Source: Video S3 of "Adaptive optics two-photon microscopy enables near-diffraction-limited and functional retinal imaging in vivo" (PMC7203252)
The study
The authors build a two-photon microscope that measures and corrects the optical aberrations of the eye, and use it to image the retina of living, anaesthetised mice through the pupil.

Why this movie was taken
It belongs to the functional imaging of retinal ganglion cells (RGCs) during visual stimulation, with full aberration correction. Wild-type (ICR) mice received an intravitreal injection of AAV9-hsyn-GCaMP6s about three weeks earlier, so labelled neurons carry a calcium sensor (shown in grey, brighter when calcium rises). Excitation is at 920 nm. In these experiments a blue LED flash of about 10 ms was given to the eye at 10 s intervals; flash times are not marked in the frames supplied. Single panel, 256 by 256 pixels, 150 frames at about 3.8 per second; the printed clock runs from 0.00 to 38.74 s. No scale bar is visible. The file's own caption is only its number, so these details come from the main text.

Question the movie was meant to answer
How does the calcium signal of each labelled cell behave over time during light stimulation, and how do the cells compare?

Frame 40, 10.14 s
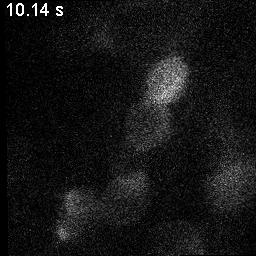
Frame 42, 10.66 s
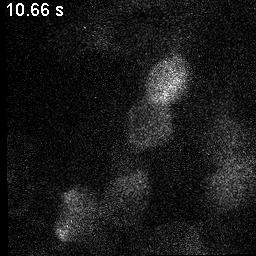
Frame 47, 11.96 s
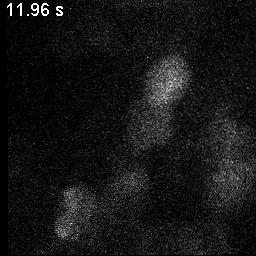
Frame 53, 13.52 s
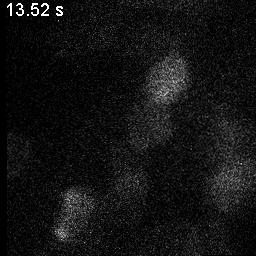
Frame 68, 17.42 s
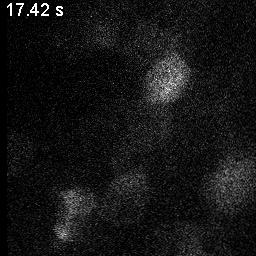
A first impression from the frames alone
A 10 ms flash is followed by a calcium loss of about 37% that takes most of the 10 s interval to reverse. Seen: the neuron loses signal from about 1 s after each inferred flash, reaches its low point at 4 to 5 s, then refills to nearly the same level, with its size and edge kept. Known: some ganglion cells are suppressed by contrast, and OFF cells lose bipolar drive when light rises. Inference: high ongoing firing is silenced for seconds, far longer than the flash and longer than sensor decay alone explains. A suppressed-by-contrast ganglion cell, an OFF cell or a tonically active displaced amacrine cell would all fit.

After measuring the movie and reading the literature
Light flash dims one retinal neuron for seconds
After every brief blue flash, one bright neuron in a living mouse's retina loses over a third of its calcium-sensor signal for several seconds and then recovers; the authors already plot this same cell and offer it as an example of ON and OFF cell types.

What cannot be tested comes first. The movie has one stimulus sign, no resting baseline, no cell marker and no spike record, so cell type and cause stay open. What is seen is solid for one cell: its signal dips after 4 of 4 flashes.

Flash times can be read from the file: four pairs of identical frames sit 39 frames apart, as in Video S2, and match the paper's flash lines. From those marks the soma falls 38-39% below its pre-flash level, with a low at 3.4-4.2 s and half recovery at 6.2-7.0 s. Changing the background estimate moves the depth only between 36 and 42%. The first reader's 37% holds; the trough is slightly earlier than stated. The flash frame is dim almost everywhere, so onset within the first half second is uncertain.

The dip is not optical. Area and edge stay constant and nothing saturates. Among 10 regions in the field, 4 dip by over 20% in all 3 testable cycles, 2 rise by over 25%, and the rest are small or mixed. In Video S2, 3 of 18 cells dip, but sooner and mostly less; in Video S1, 0 of 7 do. The slow time course is thus not repeated outside this movie.

The simplest account is a cell with high ongoing activity that is reduced by light, as in an OFF ganglion cell. How long activity stays reduced depends on the assumed sensor. With time constants of 0.8-2.5 s a simple inversion gives about 4.2-4.7 s. With 4.3-6 s, which the paper's slowest soma decay allows, it gives about 3.1 s, and much of the fall itself is then sensor lag. A pause of a few seconds is supported by that model; complete silence is not shown. Suppressed-by-contrast, ON-delayed or rebound, and amacrine readings remain. Suppressed-by-contrast cells can pause through a 20 s step, so duration does not decide.

None of this is new. Fig. 2f outlines this soma as Cell 1 and plots these dips beside ON-like Cell 2; the text names ON and OFF ganglion cells for the panel. The supplement's legends add only Fig. S9, a soma and dendrite recording. In vivo OFF responses in mouse were also reported earlier in rd10 retina. What remains is a few numbers on one published trace. The finding is real, displayed by the authors, and most likely ordinary.

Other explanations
1. Suppressed-by-contrast RGC, about 0.12. For: these cells pause to light, and sustained ones can stay suppressed through a 20 s step. Against: no specific evidence; one stimulus sign only.
2. ON-delayed-like late excitation or post-inhibitory rebound, about 0.15. For: the next flash arrives while the signal is still high or rising, and no resting level is shown. Against: the cell is already high at frame 1, though whether that was the first flash is unknown.
3. Displaced amacrine cell, about 0.10. For: hSyn should not exclude amacrine cells (established knowledge). No marker in the paper. Can overlap with an OFF response.
4. Optical cause (focus, pupil, detector), about 0.05. Against: opposite-going neighbours, constant area and edge, pupil dilated with phenylephrine. For: a common swing of the far background (about 8.3-10.8 units) and the dim flash frame; both too small or too brief.
5. Bleed-through from the ON cell below, about 0.02: wrong sign.

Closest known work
Nearest: PMC7203252 (opened, source), same cell and trace, ON and OFF RGCs named for the panel. Left as new: only our numbers and the open question of cell type.
PMC5875792 (opened, passages): in vivo mouse adaptive-optics GCaMP6s, neighbouring ON and OFF cells to a UV LED; differs in degenerating rd10 retina, longer light, one-photon imaging.
PMC9707781 (opened, passages): in vivo macaque OFF luminance cells by phase at 0.2 Hz; differs in species and stimulus.
PMC6119723 (opened, passages): review of SbC cells firing below baseline to light, up to 20 s steps, and ON-delayed cells; ex vivo, no 10 ms flash.
PMC11717361 (opened, passages): ex vivo calcium responses of SbC RGCs; differs in stimulus and preparation.
PMC10089658 (opened, passages): in vivo fall of RGC GCaMP6s signal under lidocaine; drug, not light.
PMC5177742 (opened, little relevant found). PMC12628489 (opened, review citing the source).
PMC3037260, PMC3136104, PMC4724341: not in the open collection, not used.

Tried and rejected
Copied cycles: only the four flash pairs are identical. Saturation: none in the core. Lateral drift: registered, up to about 4 px. Focus change: area and edge constant. Global dimming: rejected by opposite-going regions. Choice of background: changes depth only from 36 to 42%. Fall starting at the flash itself: confounded by the dim flash frame. Passive sensor decay with immediate return of drive: disfavoured at every time constant tried, 0.8-6 s, but slow sensors shorten the pause to about 3.1 s. My earlier statement that the left-edge soma rises as this one falls is weakened: against its pre-flash level it rises in some cycles only, the clear rise being relative to its own early post-flash level. Positive control: ON transients found in this movie, S1 and S2. S1 is a weak negative because of motion glitches and near-saturation of its main cell.

